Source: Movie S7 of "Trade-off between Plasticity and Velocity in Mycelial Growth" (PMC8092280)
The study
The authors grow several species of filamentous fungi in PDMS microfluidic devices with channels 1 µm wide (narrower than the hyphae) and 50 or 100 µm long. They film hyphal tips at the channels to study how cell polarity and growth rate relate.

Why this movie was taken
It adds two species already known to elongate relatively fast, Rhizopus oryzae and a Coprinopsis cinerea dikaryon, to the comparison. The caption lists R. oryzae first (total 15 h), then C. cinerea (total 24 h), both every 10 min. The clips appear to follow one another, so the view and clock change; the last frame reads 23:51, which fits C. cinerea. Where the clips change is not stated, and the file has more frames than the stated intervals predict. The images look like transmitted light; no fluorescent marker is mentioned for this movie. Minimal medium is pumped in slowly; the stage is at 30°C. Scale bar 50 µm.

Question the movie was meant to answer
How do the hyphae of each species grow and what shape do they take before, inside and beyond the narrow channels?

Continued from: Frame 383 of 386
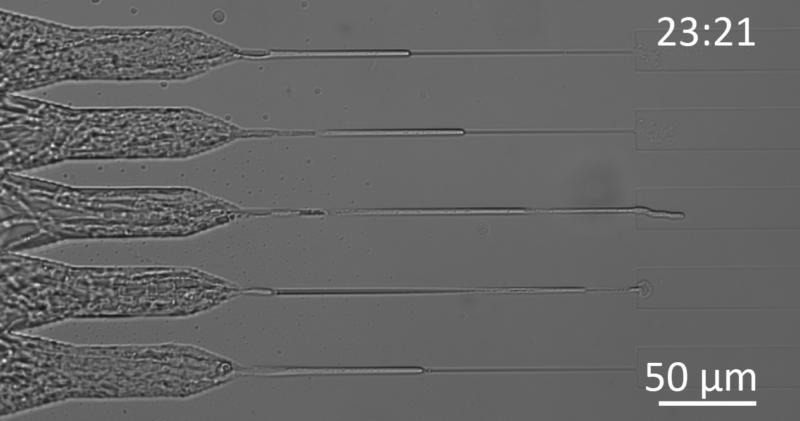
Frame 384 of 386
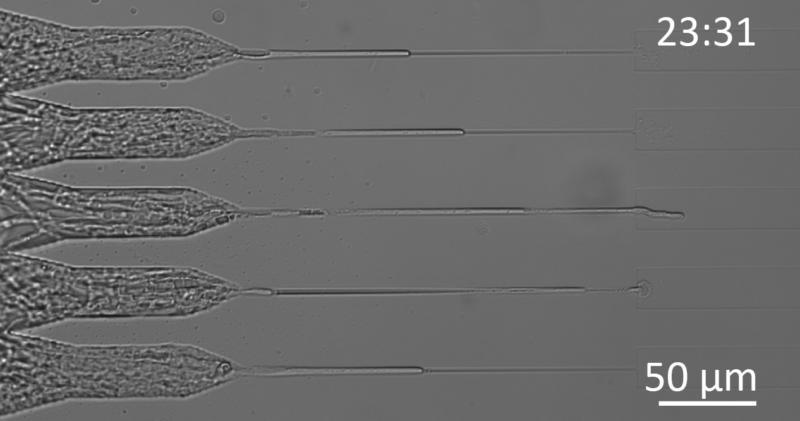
The dikaryon stays arrested, with no resolvable growth in these ten minutes. At the 60–300 µm per hour measured along the third channel, an active tip would have advanced 10–50 µm, which would be easy to see. Yet the fronts in the top, second and bottom channels, the slim tube beyond the third and the rounded body at the fourth exit all hold their positions and sizes. So even a brief burst of fast extension is excluded here, although very slow growth is not.

The dark, block-like segments at the third channel's mouth also stay in place, which weakens the idea of a later hypha actively pressing in. They could be short septate compartments or condensed cytoplasm in a stalled hypha. Within the packed funnels, hyphal outlines change only slightly in contrast, consistent with a small focus shift, so I see no evidence of new branching there.

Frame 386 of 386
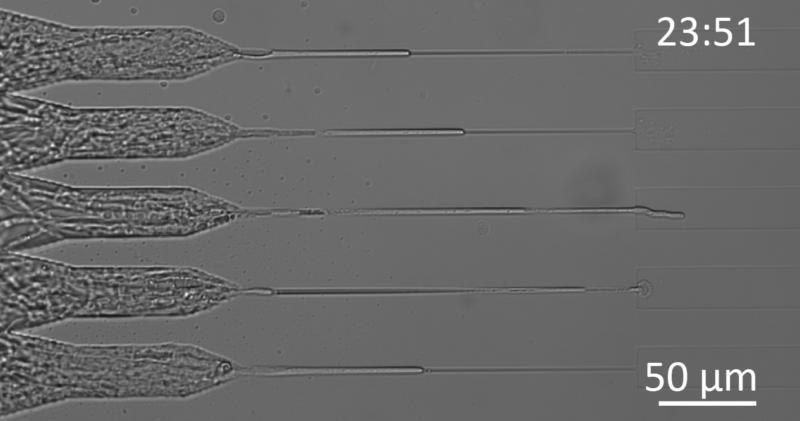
The dikaryon ends the movie still arrested: over these last 20 minutes, a tip moving at the earlier 60–300 µm per hour would have gained 20–100 µm, yet none advances. The fronts in the top, second and bottom channels, the tube beyond the third and the rounded body at the fourth exit all stay in place. The packed hyphae behind also keep their arrangement.

Across the two clips, *R. oryzae* crept through its channels and then swelled or burst without regaining a tube, whereas one *C. cinerea* hypha crossed quickly and emerged tubular before stopping. Probably its vesicle delivery stayed focused through the squeeze, and its wall then hardened as growth ceased. I drew the species contrast too firmly, because it rests on that single clear emergence, and the fourth channel's tip probably burst as *R. oryzae* tips did. Fast free growth therefore did not guarantee continued extension here. The tips stopped almost together, before the funnels were packed, so crowding alone is a weak explanation for the arrest; confinement combined with some shared change is more likely. Whether these hyphae are alive remains open.

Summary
A hypha lengthens at one dome, where vesicles deliver wall material and turgor stretches the soft wall. In *R. oryzae*, free hyphae reached about 70–130 µm per hour, but confined fronts advanced only about 5–17 µm per hour. Tips left the second, bottom and third channels by about 08:00, 14:00 and 28 h. Each rounded to about 10–12 µm without forming a tube, so delivery had probably spread around the surface. The fourth tip probably burst within ten minutes at 23:30, and the third failed slowly between about 32 and 37 h. The clip far exceeds the stated 15 h; in its clockless frames the swellings stay still while one strand keeps sliding toward the colony, so time is still passing.

The leading *C. cinerea* hypha arrived at 07:40, extending at up to about 400 µm per hour. It ran most of its channel at about 300 µm per hour, slowed to 60, emerged at 09:40 as a slim, 26 µm tube, and stopped at 10:00. Three other fronts halted midway within about ten minutes of it, and a stalled fourth tip probably burst at 15:30. Nothing in the channels advanced afterwards, to 23:51.

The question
The movie answers this partly. Before the channels, both species form branched tubes (frames 50–81, 291). Inside, *R. oryzae* slows about tenfold (frames 50–146), whereas one *C. cinerea* hypha crosses quickly and three fronts stall (frame 339). Beyond, emerging *R. oryzae* tips swell (frames 50, 98, 194) or burst (frames 146, 227); *C. cinerea* gives one tube, then arrest, and one body that is probably expelled contents (frames 339–386).

Numbers are small, and *C. cinerea* channels measure about 200 µm against 53 µm, so species and channel length are confounded.

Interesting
1. *R. oryzae* may sometimes recover its axis. At time zero, long tubular filaments already lead from the top and bottom exits. The top one later slides about 22 µm in step with the contents of its channel, so it is probably continuous with the hypha inside. Which way it first grew is unknown; film from inoculation.

2. *C. cinerea* tips stopped almost together at different depths while the mycelium behind kept packing the funnels. A shared change, such as local oxygen, nutrient or flow, acting on confined tips could explain this. I am confident of the timing, not the cause. Medium exchange after arrest, with labelled vesicles, would test it.

3. Arrest and loss of shape are separable: the *C. cinerea* tube stayed slim for over 13 hours after stopping, perhaps because its wall hardened or turgor fell. Failure also differs: two tips, one in each species, gave way within ten minutes, but the third *R. oryzae* swelling over hours. Confidence is moderate for bursting, low for mechanism. Wall and viability dyes would reveal plugs and rupture; osmotic support should delay failure if turgor drives it.

